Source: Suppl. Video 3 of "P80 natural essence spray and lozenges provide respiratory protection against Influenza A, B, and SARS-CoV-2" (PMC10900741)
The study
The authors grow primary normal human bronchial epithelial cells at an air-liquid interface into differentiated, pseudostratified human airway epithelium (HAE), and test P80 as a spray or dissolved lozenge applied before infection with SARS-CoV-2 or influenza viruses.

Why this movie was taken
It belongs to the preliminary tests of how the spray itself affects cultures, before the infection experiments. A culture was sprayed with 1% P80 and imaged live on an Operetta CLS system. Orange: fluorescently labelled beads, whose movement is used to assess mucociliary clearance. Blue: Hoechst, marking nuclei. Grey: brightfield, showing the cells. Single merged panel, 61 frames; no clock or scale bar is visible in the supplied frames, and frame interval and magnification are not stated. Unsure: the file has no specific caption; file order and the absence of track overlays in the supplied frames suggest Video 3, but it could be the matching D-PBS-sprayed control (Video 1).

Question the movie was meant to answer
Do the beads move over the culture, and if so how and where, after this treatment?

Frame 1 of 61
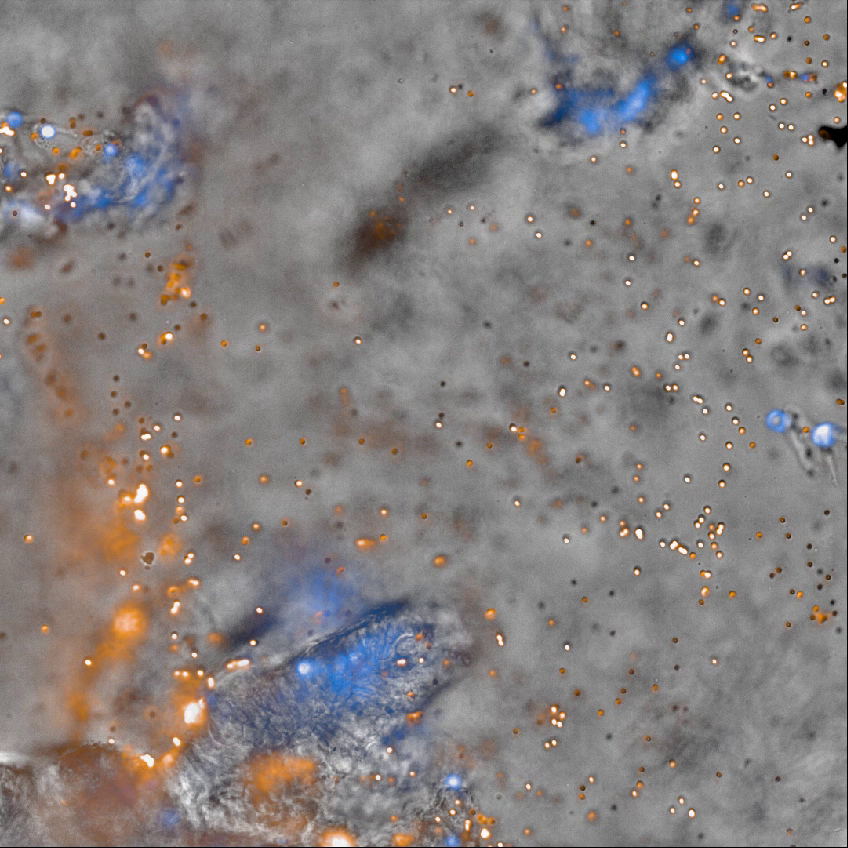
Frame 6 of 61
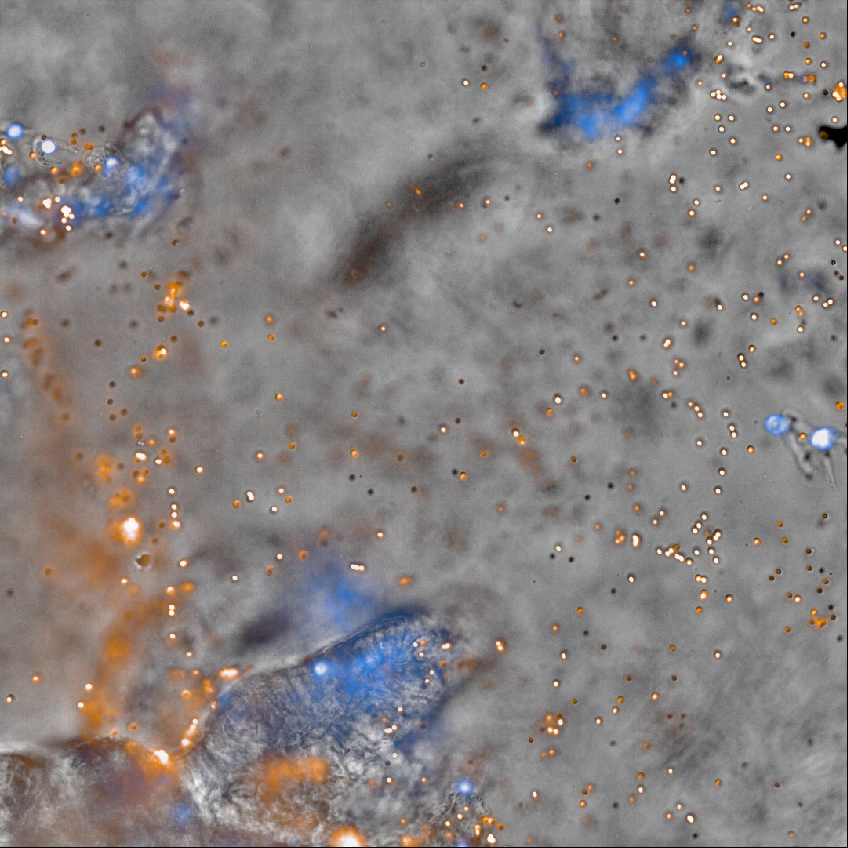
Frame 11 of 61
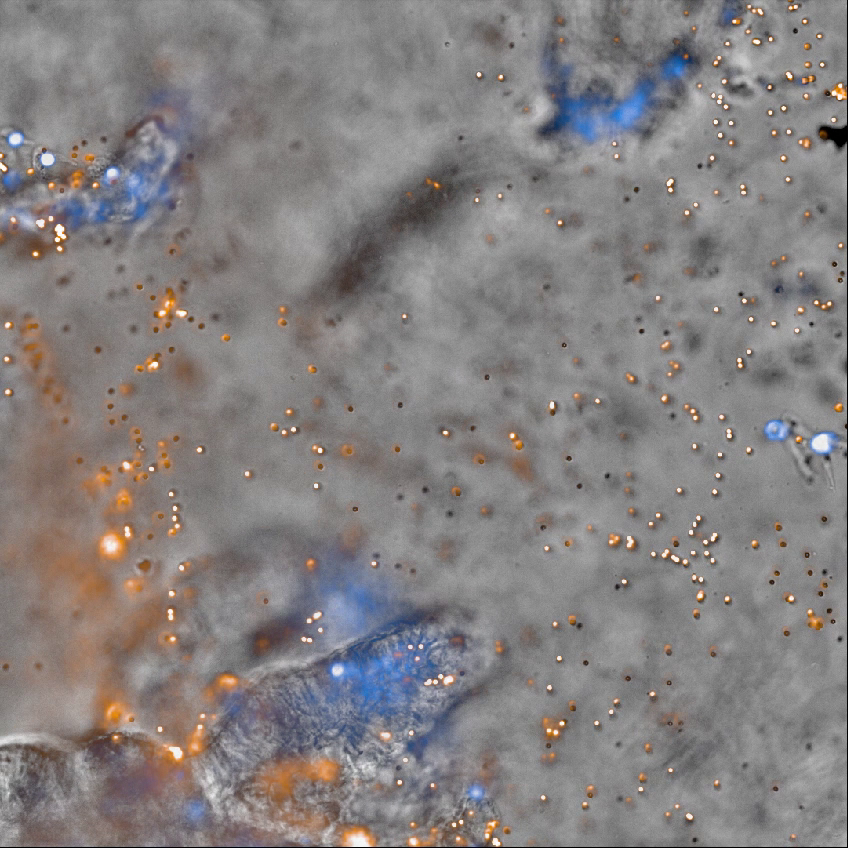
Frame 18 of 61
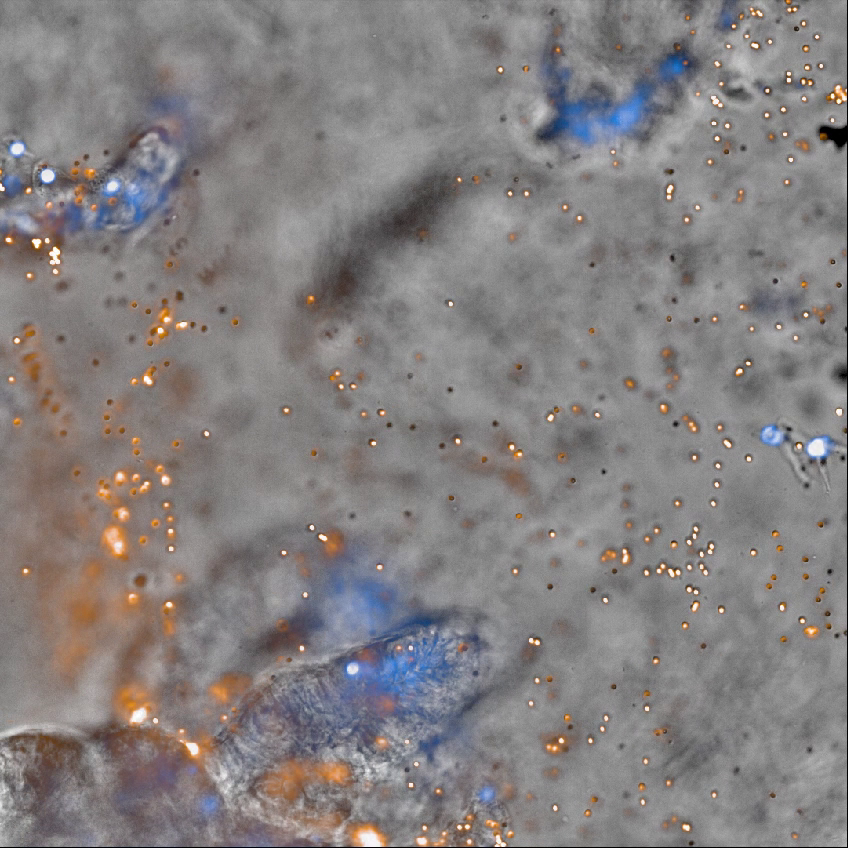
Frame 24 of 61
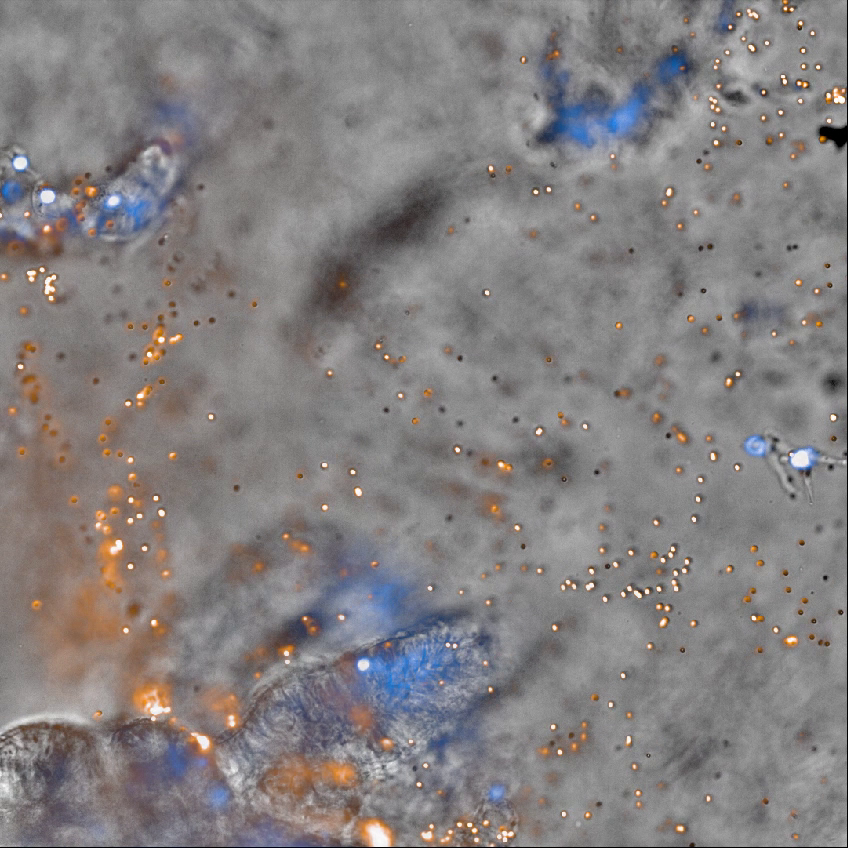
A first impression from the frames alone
A folded epithelial fragment advances tip-first while fluid along its edge runs the opposite way, as a ciliary self-propelled body would. Seen: the sharp nucleus, striated columnar border, basal cleft and neighbouring lobe shift and turn together toward the tip throughout, while beads along the edge travel from tip to base. The far-side clump and a dark object at the far margin hardly move, so stage drift does not explain this. Established: ciliated surfaces push fluid one way and feel the opposite reaction, and motile airway spheroids move by cilia. Inference: cilia on the fold still beat with a shared direction after the sheet has loosened, so tissue that no longer clears a surface becomes a swimmer and a stirrer. Cilia are not resolved, and an outside current could also move the mass.

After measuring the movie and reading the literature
Airway tissue turns against the flow beside it
In one recording, a folded piece of human airway lining drifts and slowly turns as one body with its neighbouring tissue while beads beside its exposed edge stream the opposite way; beating cilia may drive both, but no cilia were seen and that cause is untested.

The decisive tests cannot be run here: cilia are not resolved, they were not stopped, and most of the moving body is out of view. The one mechanistic test that could be run was not passed. What follows concerns one body in one field.

The observation itself holds. A folded columnar mass and the lobes joined to its base move about 130-165 px while a dark object at the margin stays within about 3 px. Three fold points fit a rigid body turning 14.6 degrees clockwise about a centre some 390 px below the frame. Fold and lobes change speed together, r=0.94 or more; the separate left clump does not. So this is better described as the visible rim of a larger, slowly turning raft than as a fragment advancing alone. Rigidity is imperfect: the lobes turn more than the fold.

Along the fold's edge, 104 of 117 bead steps run from tip to base in the fold's own frame. Median slip within 45 px is 8-25 px/frame and falls to 3-5 at 90-150 px, against 1.9-3.7 for the fold, so advancing tissue does not create the appearance. Flow greatest beside a columnar border suggests beating cilia, by established knowledge. A blue two-cell clump peaks at 73 px/frame at the border, but it already moved at 37 about 200 px away, and had moved in an earlier burst. It may swim itself, or ride an unsteady jet, so I do not rest the case on it.

Does the reaction move the tissue? The direction and the sense of rotation fit, and trackable fluid on three sides moves mostly against the tissue. Against this, edge flow and fold speed correlate at 0.31-0.59, never significantly, and inconsistently before frame 46. Lobe edges show almost no slip. The return loop correlates negatively with fold speed, and late speeding-up is shared by distant beads. An unseen current, a push elsewhere on the raft, or recoil of an attached sheet remain open.

The only other field is almost static, but it lacks a comparable edge, so there is no independent repeat. The track movie of this field shows particles carried by the tissue.

The paper's text and legends report only bead speed; the image of Suppl. Fig. 1b could not be opened. Cilia-driven motion of airway tissue is known, nearest in spinning nasal explant spheroids, also in Anthrobots and AggreBots. What is left is a possible new case, an open raft with its edge flow in the same record. A wider field, fast imaging of cilia and a ciliary stop would decide it.

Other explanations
1. Raft dragged or turned by an unseen current or by cilia elsewhere on it, below the frame or focal plane: about 30%. For: rotation centre out of view, no reliable edge-flow coupling, shared late speeding-up. Against: visible fluid on three sides runs mainly against the motion. 2. Recoil, contraction or peeling of a still-attached sheet, cilia merely pumping past: about 18%. For: smooth motion, imperfect rigidity, attachment could be out of view. Against: fold rigid to 1.5 px, similar rotation in both halves. 3. Stage drift, focus, or beads only seeming to go backwards: about 1%; edge slip exceeds fold speed severalfold and the dark margin is fixed. Separately, for the bead stream alone: an outside, non-uniform jet is about 10-15%; it is helped by the clump reaching 37 px/frame about 200 px from the tip and by far-field bursts, and opposed by slip being greatest next to the edge. The clump may itself carry cilia and swim (untested), so it is not clean flow evidence.

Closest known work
Nearest: PMC5364668 (opened), nasal brush cells and sheets form explant spheroids, some of which are spun by their own cilia, mostly the large ones; same native-tissue, cilia-driven turning, but closed spheroids, and no flow map in the passages read. PMC10811512 (opened): Anthrobots from NHBE cells, ciliary propulsion, linear or circular paths; deliberately made spheroids. PMC12467051 (opened): AggreBots, translation and rotation by exterior cilia, compared with PCD-derived (cilia-defective) parts; engineered bodies. PMC10220522 (opened): apical-out organoids with beating cilia, no locomotion in the passages found. PMC3487807 (abstract only): ciliated cells detach in bronchial cultures. Left as new: only the record of an irregular, open raft moving opposite to a measured edge stream, n=1, cause untested.

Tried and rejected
Stage drift (fixed dark margin; an earlier template at (835,195), placed off that object, wandered 24 px and was replaced). The first bead tracker is limited to about 11 px/frame and misses the fast edge stream, so the surrounding-fluid projections describe slower beads only; a direction-symmetric linker and kymographs were used for the edge. Kymograph cross-correlation mostly picked slow trapped beads near the base; not used for speeds, though its fast peaks were base-ward. Edge-flow/fold-speed coupling: six binnings, none significant. Slip at the lobe edge: near zero. No force balance: no scale, no clock, body out of frame.

